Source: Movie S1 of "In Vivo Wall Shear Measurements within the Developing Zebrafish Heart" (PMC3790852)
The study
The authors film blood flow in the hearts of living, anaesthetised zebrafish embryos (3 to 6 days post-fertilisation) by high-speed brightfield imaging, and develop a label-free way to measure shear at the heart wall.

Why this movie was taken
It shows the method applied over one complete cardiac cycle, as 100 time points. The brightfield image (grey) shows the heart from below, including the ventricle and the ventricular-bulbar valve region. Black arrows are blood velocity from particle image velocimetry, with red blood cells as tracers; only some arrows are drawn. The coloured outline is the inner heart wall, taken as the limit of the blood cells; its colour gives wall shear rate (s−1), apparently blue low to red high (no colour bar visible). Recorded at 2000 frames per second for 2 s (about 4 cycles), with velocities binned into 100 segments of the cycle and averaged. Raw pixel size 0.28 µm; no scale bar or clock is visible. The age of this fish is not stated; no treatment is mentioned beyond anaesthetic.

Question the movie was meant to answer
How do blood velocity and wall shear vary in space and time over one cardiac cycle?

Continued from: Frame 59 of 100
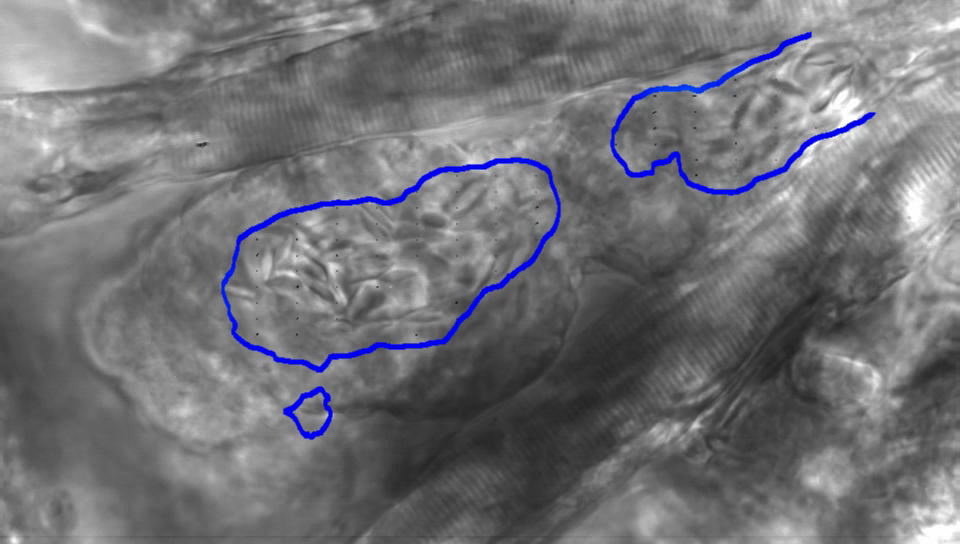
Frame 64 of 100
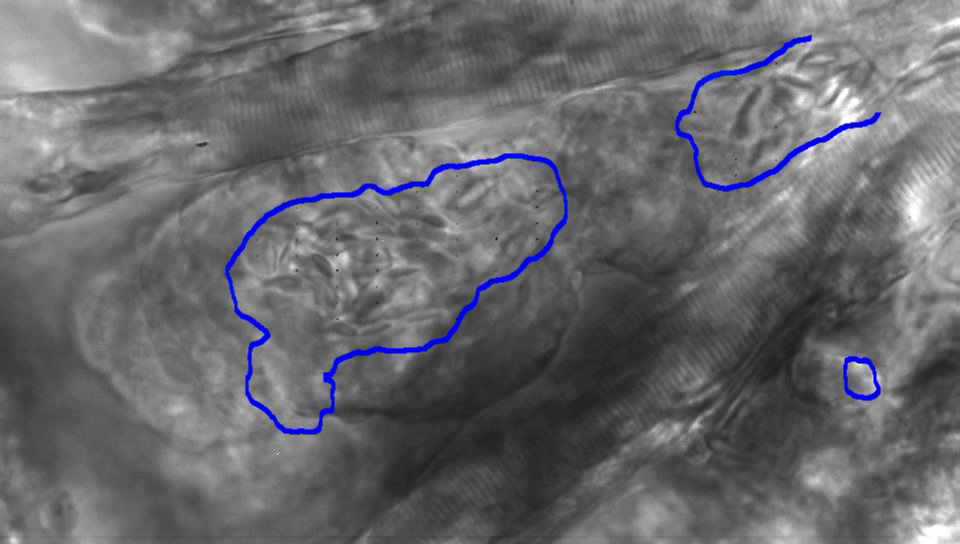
The ventricle is relaxing slowly behind a closed outlet, and its blood starts to part. Over about 25 ms, cells in the body and outlet half keep creeping toward the valve, apical cells stop sharing that drift, and the heart's outer surface at the apex moves outward. Such slow lengthening is the first hint that the chamber is taking in blood, though falling wall tension could also reshape it. The side pocket enlarges, joins the lumen and stays joined as its mouth widens, while the adjoining apical side becomes smoother and poorer in sharply focused red cells. Plasma or out-of-focus blood may be entering there, or a trabecular recess reopening. Velocities are tiny and shear stays low, so no filling jet is established.

The bulbus finishes draining: the forward drift of its red cells dies out near the middle of the interval and the weak wall shear disappears with it. At the same time the indentation extends from both sides into a pinch that isolates the valve-end pocket within about 10 ms, and the pocket then disappears from the outline. The elastic wall or leaflets may be closing around it, but loss of detectable cell motion is at least as likely, especially as a spurious outline appears outside the heart.

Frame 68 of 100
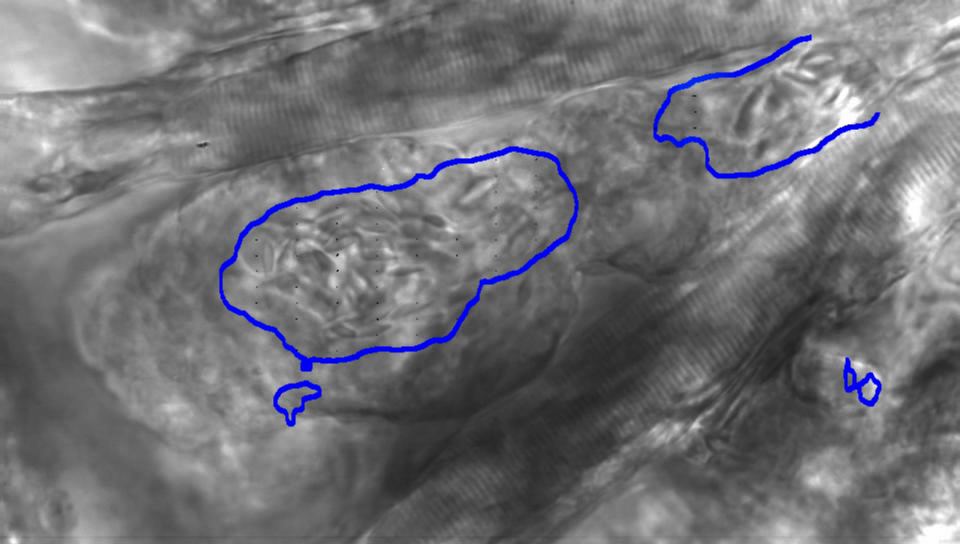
The ventricle is slowly lengthening behind a closed outlet. Its apical and outlet ends each edge outward by a small but steady amount over these 20 ms, the heart's outer surface moves out with the apex, and blood in the body keeps creeping toward the outlet while apical cells hold or edge the other way. Myocardium is probably lengthening as tension falls, perhaps drawing in blood slowly from outside the plane. No directed stream appears, and shear stays low.

The side pocket is weaker evidence than this movement. It shrinks over about 10 ms and drops out of the outline, with only a fragment reappearing; a real inlet should have passed blood into the lumen, whereas weak cell motion at the detection limit would make the outline come and go like this.

In the bulbus, the outline reaches back toward the valve, so the pocket that vanished was probably just undetected. One wall moves slightly inward, through residual elastic recoil or cells clearing from the margin, but the cells inside hardly move and no outflow resumes.

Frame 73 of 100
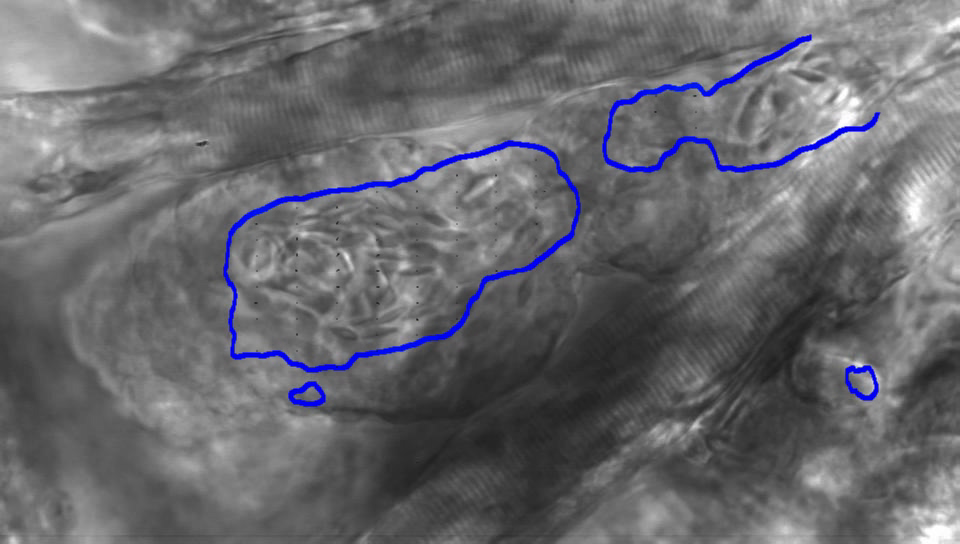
The ventricle is filling slowly, still behind a closed outlet. Over about 25 ms its red cells separate more clearly: those in the body creep toward the outlet, those near the apex creep apexward, and the heart's outer surface at the apex keeps moving outward even though the traced blood boundary there does not. Spreading in both directions behind a shut valve requires a supply from outside the plane, probably the atrium, but no directed jet appears and shear stays low. Passive entry as the wall lengthens is the likeliest reading.

The apical corner beside the side pocket also fills out: the lumen joins the pocket within 5 ms, the mouth broadens, and a rounded shoulder becomes a blunt corner, while the pocket's tip retracts and detaches again. Plasma or blood entering out of focus, or relaxing myocardium opening a recess, could explain it, although outlines here flicker.

The bulbus outline extends stepwise back toward the valve and its pocket widens, while downstream cells hardly move. Slight leaflet or wall motion may be making stagnant blood detectable again; a cell-free gap remains, with no sign of leak or renewed ejection.

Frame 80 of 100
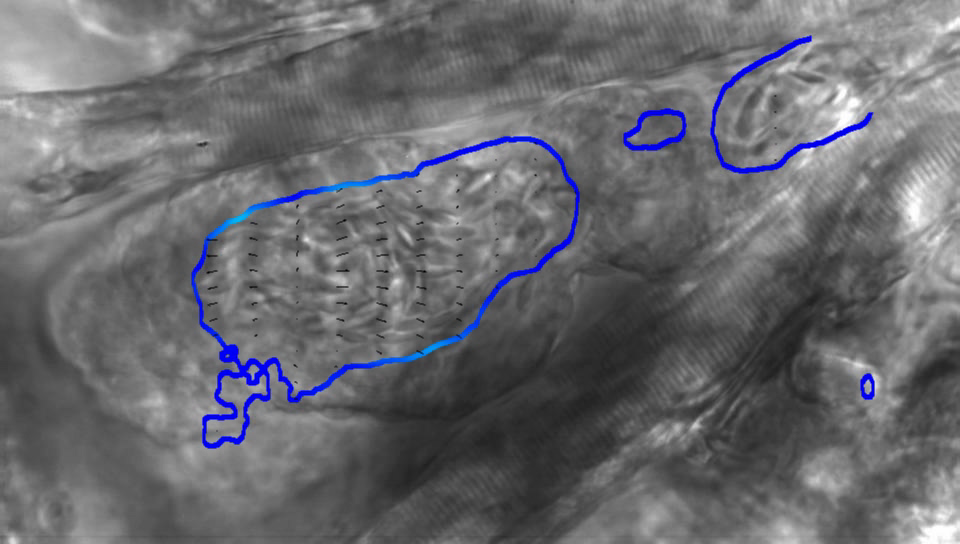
The ventricle passes from slow filling to fast filling, probably because the atrium is now contracting. For the first 15 to 20 ms its red cells go on creeping apart, toward the apex on one side and the outlet on the other, while the apex and the heart's outer surface move outward. In the last 10 to 15 ms this motion accelerates, and the vectors rise sharply in the final 5 ms. Blood diverges from a nearly still zone, which fits inflow entering between the two streams, from the side or out of focus, rather than blood redistributing in a closed chamber. Shear rises modestly along both long walls.

The blunt corner seen earlier is cut away within 10 ms, so it was weak evidence. A patchy outline later reaches toward that side, perhaps marking the inlet, but it is too irregular to trace the canal.

The outlet remains shut. The valve-end bulbar pocket pinches off and shrinks in outline, more likely lost detection of stagnant blood than ejection.

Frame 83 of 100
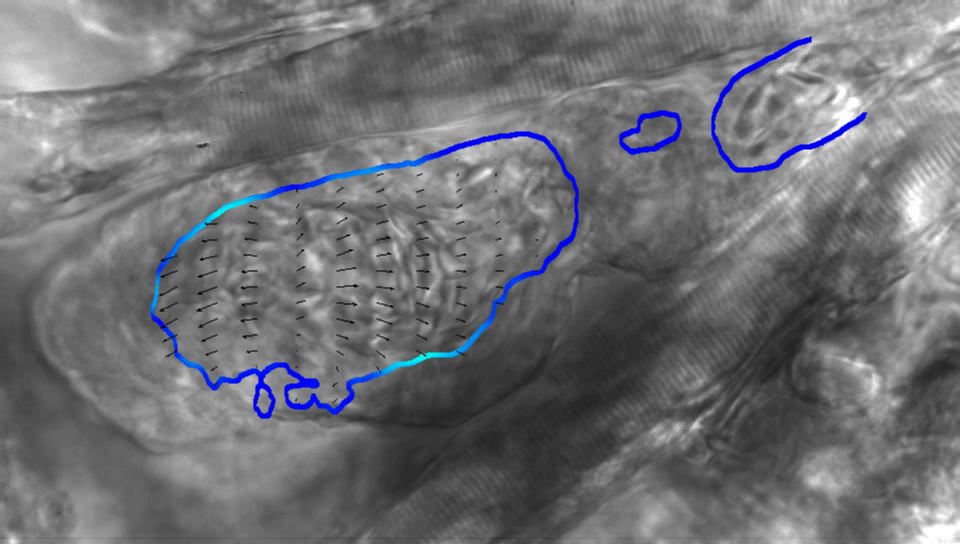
The ventricle is filling fast, and the incoming blood is stretching its apex. Over about 15 ms the red cells push apexward and the heart's outer surface follows by a smaller amount, so the wall is probably being distended and thinned, though cells entering a cell-poor margin may add to the shift. Velocities climb for about 10 ms, then roughly level off.

Blood still diverges from the same nearly still zone, now also fanning toward the side walls. Such spreading needs a supply from outside the focal plane, which strengthens the case for atrial inflow. Shear fits this: it stays low on the wall beside the still zone and rises to moderate levels on either side, toward the apex and along the outlet half. A matching rise on the apex's other flank is brief and less certain, because the outline there keeps breaking up.

Flow dies away before the outlet end, which hardly moves, as expected against closed leaflets. The bulbus stays almost still.

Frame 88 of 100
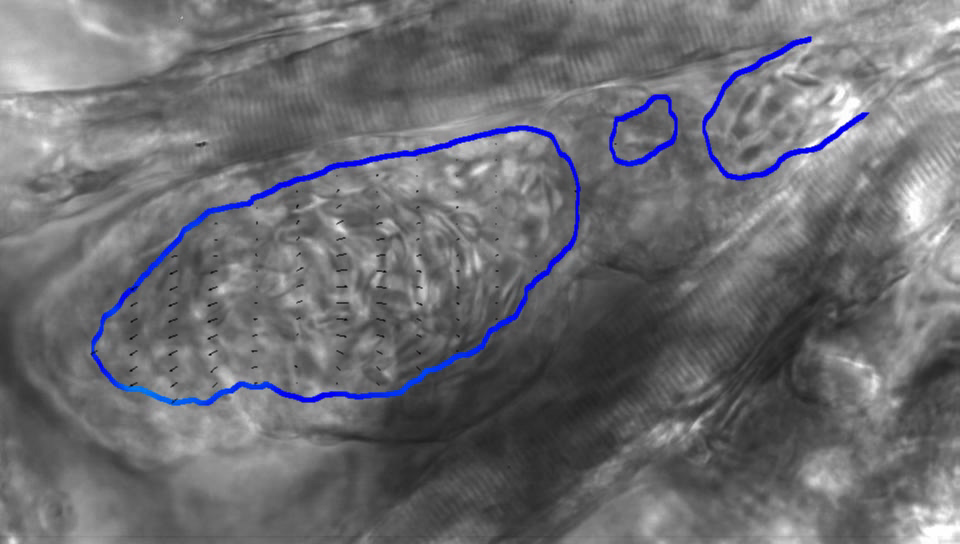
The ventricle keeps filling, but the inflow is waning, probably as atrial contraction nears its end and the stretched chamber pushes back. Over about 25 ms, vectors shorten on both sides of the diverging zone, yet blood still runs toward the apex and the outlet, so filling has not finished. The apical blood-cell boundary advances quickly for about 10 ms, then more slowly, tapering toward one flank. It moves much farther than the heart's outer surface, which supports wall thinning, with red cells also occupying space that had been cell-poor.

The body widens along the flank with the broken outline, which becomes continuous as cells spread there. The still zone shifts apexward, perhaps because the chamber is lengthening that way or the inlet flow is changing direction.

Shear falls along both long walls, lasting longest as a modest patch on the apical flank where blood still moves beside the lining. The outlet gap persists. The bulbar pocket is briefly reduced, then enlarges in outline, but its nearly still blood shows no leak or ejection.

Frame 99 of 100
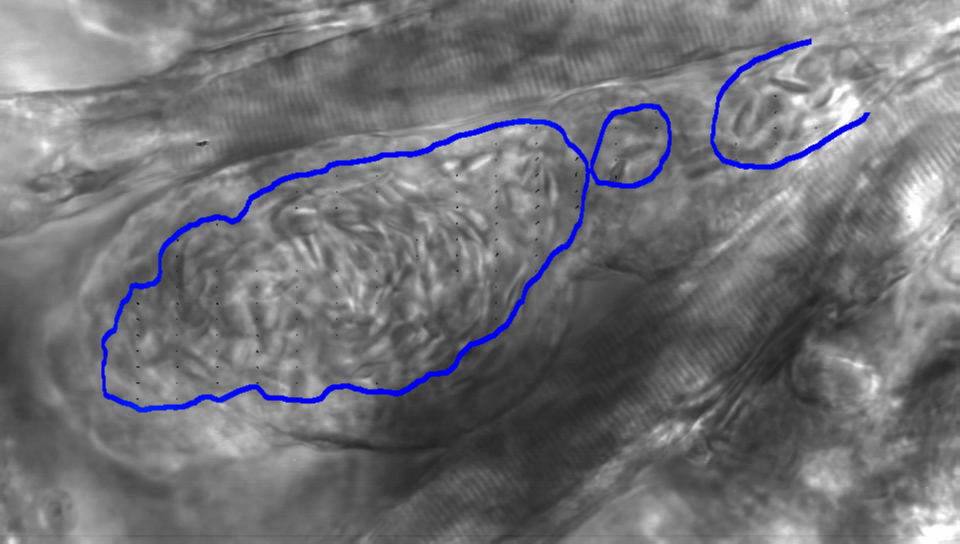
The ventricle finishes filling, pauses and probably begins contracting for the next beat. Over the first 20 to 25 ms its diverging flow dies away, as expected when atrial contraction ends, while the apex makes its last small advance. Blood then lies almost still and shear is low everywhere.

In the last 15 ms the apex draws back and the outlet end bulges toward the valve, while the blood-filled area shrinks by only about a twentieth. This reciprocal shift fits early, nearly isovolumic contraction: myocardium tightens apically and shifts blood toward the still-closed outlet. The apical flank also grows stepped and indented, perhaps as trabeculae press inward, though the outline is unreliable where cells barely move.

The bulbar pocket enlarges and its outline finally touches the ventricle's, closing the drawn gap. The leaflets may be yielding or about to part, but no stream of red cells crosses, so ejection has not begun. The state approaches the broad, packed ventricle at the start, completing the cycle.

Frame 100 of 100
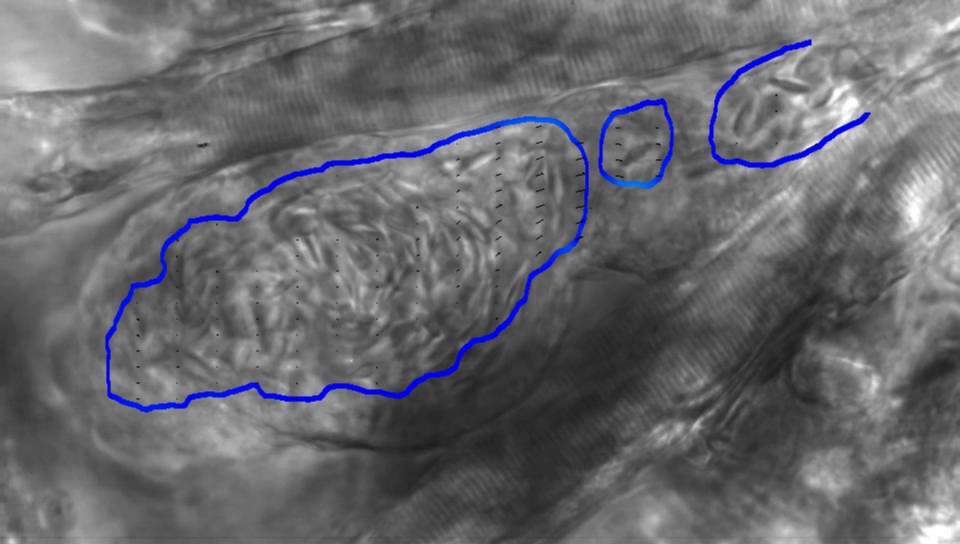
The ventricle is now pressing its blood against the outlet, on the verge of ejection. Within this 5 ms step, red cells in the outlet half start moving together toward the valve, while mid-ventricular and apical cells barely move and the apex draws in slightly more. This strengthens the case for contraction: tightening myocardium is probably raising pressure and driving blood toward the leaflets. The outlet end becomes blunter, and shear begins to rise on its two shoulders.

Blood in the bulbar pocket also begins to move, with weak shear along one wall, and its valve-side boundary shifts away from the ventricle. The leaflets may be bulging into the bulbus and pushing blood ahead of them, though a first opening outside this plane is possible. The gap between the outlines reappears, so the contact I noted was not evidence of leaflets parting. No red cells visibly cross yet; in the phase-averaged cycle, the next step is the outflow seen at the start.

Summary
The embryonic ventricle works as a pump with one-way outflow: inflow, probably from the atrium, refills it, its myocardium ejects the blood, and outlet leaflets stop visible backflow. Times assume about 5 ms per frame.

Ejection fills roughly 0–190 ms. It is fastest in the first 60 ms, then declines as both ends of the ventricle shorten; the blood-filled area falls by a little over half. The neck pinches at 170–175 ms, and a lasting gap separates the red cell columns from about 195 ms. Ventricular blood then reverses briefly, its area growing by about a tenth, without visible leak. The bulbus drains clearly for about 20 ms after the first separation and creeps forward until about 305 ms, probably by elastic recoil.

The ventricle is nearly still until about 270 ms, then lengthens slowly, its blood creeping apart from about 300 ms. Fast filling starts near 390 ms, peaks near 400–410 ms and fades by about 455 ms: blood diverges toward apex and outlet and the apex expands. By 495 ms blood presses toward the outlet.

The outlet pinches at two levels. The neck is the better candidate for the valve, since its closure stops flow. The gap that opens within 5 ms at the start lies farther along and may be a collapsed bulbar inlet refilling.

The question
The movie answers this partly: the spatial and temporal pattern is clear, but magnitudes are not, without a colour bar or arrow scale.

Velocity and shear are highest during ejection around the outlet and lowest at the apex. The strongest shear in frame 1 is on one wall of the pocket between the two constrictions; frame 24 shows moderate shear there and along the neck. Both nearly vanish after closure (frames 50, 73), apart from slow creep. Filling produces a shorter, moderate rise along the long walls (frames 80–88). Shear begins rising at the outlet shoulders in frame 100.

Values beside reversed vectors or broken outlines are unreliable, and phase averaging hides beat-to-beat variation.

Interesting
1. The ventricle refills in two phases: about a fifth of its regained area comes slowly before 390 ms, the rest in one late burst. Filling may depend mainly on atrial contraction because the relaxed wall is stiff or recoils weakly. Fairly confident of the timing, less of the cause, since the atrium is not identifiable and area is not volume. Test: film both chambers with a myocardial reporter, then silence the atrium optogenetically.

2. Apical blood reverses direction between ejection and filling, whereas near the outlet it runs mostly forward in both, apart from a brief reversal at closure. Endocardial regions may therefore receive different mechanical cues. In the outlet, klf2a and Notch reporters are strongest where the channel is narrowest (PMC6779468). Confident of the flow, speculative about the response. Test: map signed shear against klf2a, before and after changing flow.

3. A pocket between the two constrictions separates in outline, then carries high one-sided shear. It could be a leaflet-bounded sinus, the short muscular conus described between ventricle and bulbus (PMC6779468), or a collapsible bulbar inlet; low confidence, because stagnant cells escape detection. Test: fast light-sheet imaging of labelled endocardium, myocardium and red cells.

